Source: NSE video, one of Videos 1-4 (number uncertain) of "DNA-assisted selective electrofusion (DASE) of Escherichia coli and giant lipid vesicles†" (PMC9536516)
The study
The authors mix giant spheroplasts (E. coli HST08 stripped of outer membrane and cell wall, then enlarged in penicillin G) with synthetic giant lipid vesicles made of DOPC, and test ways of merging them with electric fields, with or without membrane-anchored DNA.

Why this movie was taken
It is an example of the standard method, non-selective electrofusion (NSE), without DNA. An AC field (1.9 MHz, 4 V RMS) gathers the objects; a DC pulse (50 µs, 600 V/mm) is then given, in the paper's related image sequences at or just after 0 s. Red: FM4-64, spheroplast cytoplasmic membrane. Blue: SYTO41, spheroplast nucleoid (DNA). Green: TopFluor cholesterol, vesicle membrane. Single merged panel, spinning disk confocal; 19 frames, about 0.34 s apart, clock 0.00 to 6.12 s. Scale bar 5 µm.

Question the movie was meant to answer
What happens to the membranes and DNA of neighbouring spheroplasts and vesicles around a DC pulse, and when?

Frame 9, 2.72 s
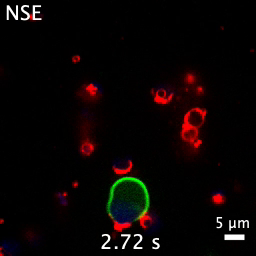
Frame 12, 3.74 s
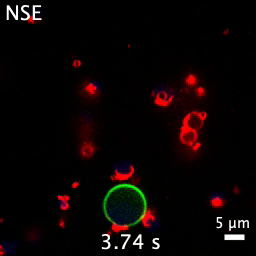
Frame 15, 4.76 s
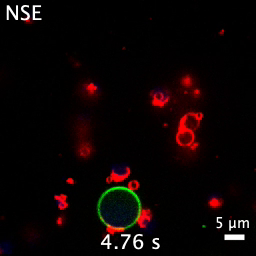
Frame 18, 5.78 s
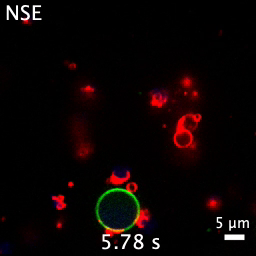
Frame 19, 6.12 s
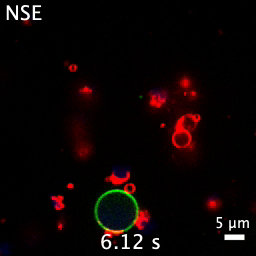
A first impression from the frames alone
Ruptured spheroplasts stay as open cups for seconds instead of closing their membrane edge. Frames: the FM4-64 outline becomes a crescent by 2.38 s and is still a crescent at 6.12 s. Established: a free edge in a fluid bilayer is costly, and micrometre pores in simple vesicles usually close in milliseconds to about a second unless tension, edge-active molecules or a gel-like content hold them open. Inference: the spheroplast membrane may be stabilised by protein, residual peptidoglycan or lipopolysaccharide, membrane folding, or nucleoid and cytoplasm plugging the mouth. The fused hybrid shows no visible gap under the same conditions, so the difference may lie in membrane composition.

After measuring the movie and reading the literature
One burst bacterial sphere stays cup-shaped for seconds
After an electric pulse, one of eight damaged-looking wall-less E. coli cells that I looked at kept a one-sided gap in its membrane stain until its movie ended almost four seconds later, while another looked closed again within about 0.7 s, so staying open is not a general property of this membrane and its cause is untested.

Limits first. One optical plane, no z-stack, no second membrane dye and no nuclease test: a free membrane edge and its cause cannot be proved here. Several figure images, including Fig. 1 and S8, were not opened.

What is seen. Above the vesicle, a small spheroplast has a closed FM4-64 outline through frame 7 (2.04 s). From frame 8 to the last frame, 6.12 s, its upper side lacks stain over 90-150°. Red in the mouth decays without an outer peak and lies below the faintest arc of an intact spheroplast in the same movie. Weak SYTO41 fills the cup and slightly passes its rim. The vacuole-bearing cell does not support the claim: its gap is gone by frame 12 and was partly scored before the change. So one of the two named cells is confirmed.

How general is it? Of eight damaged-looking cells in four movies, one holds a gap to the end. One L-DASE cell is an arc on a larger blue disc for about a second before leaving focus. One Z-DASE cell expels its whole nucleoid and looks closed one to two frames later; my gap threshold missed its opening, so this rests on the rim level and the picture. One more Z-DASE cell stays closed beside a small blue ball. Four cannot be judged. 'Spheroplasts stay open' is therefore too wide.

Why one stays open. DNA and cytoplasm in the mouth is my leading guess, at about 35%. Both clear cups have blue at the mouth, and the emptied cell looks closed while its expelled nucleoid stays compact. Evidence against it: the blue in the main cup is dim, about half the summed signal vanishes at opening, and in two other cells blue lies outside rings that look almost closed for some frames. Low edge tension, a dye-poor cover, folding, and tilt all remain; summed red nearly doubles, so the plane or the folding does change. The hybrid is a poor control for composition, because it contains a large DOPC vesicle.

Print. The passages and figures read do not report it. Fig. 6 seems to show this event, crops out the cup, and shows a leaking neighbour without comment. Pulse-made pores lasting about 2 s, or up to minutes in agarose, are known in giant vesicles (PMC8188222). What remains new is small: a similar gap in one bacterial spheroplast, with an untested idea that DNA in the hole delays closing.

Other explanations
1) Low edge tension or a stabilised edge in the bacterial membrane: about 25%. For: anionic lipid lowers edge tension (PMC8188222). Against: s007 shows 1 spheroplast looking closed in under 0.7 s, though in one plane and with DNA zippers present. 2) No free edge; a dye-poor membrane or bleb covers the DNA: about 20%. For: FM4-64 is very uneven on intact cells (44 to saturation on one cell), and Fig. 6 has partial red outlines at t = 0. Against: mouth red is below the faintest intact arc and has no outer peak. 3) Focus, tilt or rotation alone: about 10% for the top cell, likelier for the vacuole-bearing cell and s011. For: summed red changes nearly twofold. Against: gap direction and width are stable for 12 frames and blue spills at onset. 4) Folded excess membrane or tension holding it open: about 10%; red saturates on the cup floor and small rings appear beside it. The fused hybrid is not a fair composition control: it includes a large DOPC vesicle and its DNA has spread.

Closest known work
Nearest: PMC8188222 (opened). Same: one DC pulse opens micrometre pores in giant vesicles; about 50 ms in phosphatidylcholine, about 2 s for some, seconds to minutes when embedded in agarose; anionic lipid lowers edge tension. Differs: synthetic lipid, no nucleoid, gel is outside. Left as new: only that a similar long-lasting gap appears in 1 pulsed E. coli spheroplast, with DNA at the mouth. PMC8372035 (opened): beta-lactam bulging and lysis of walled E. coli; no pulse, and no fate of the rim in passages read. PMC6544639 (abstract only): actin shell inhibits macropores in pulsed vesicles. PMC4834629 (abstract only): explosive lysis, fragments rapidly form vesicles. No paper on pulsed spheroplasts staying open was found, in a search limited to open abstracts.

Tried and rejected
Display clipping as sole cause: rejected by mouth red against the faintest intact rim. Bleaching: rejected, summed red rises. Automatic arc fit in a check locked on wrong centres in several frames; not used for widths. A check's gap threshold scored 0° in s007 in every frame, including frame 7 where an opening is visible by eye; it therefore failed its positive control there, and the reclosure rests on weakest rim level (228, 103, 160, 226 in frames 6-9) and the picture. One opening direction set by the field: not supported, DNA leaves in different directions in different cells.

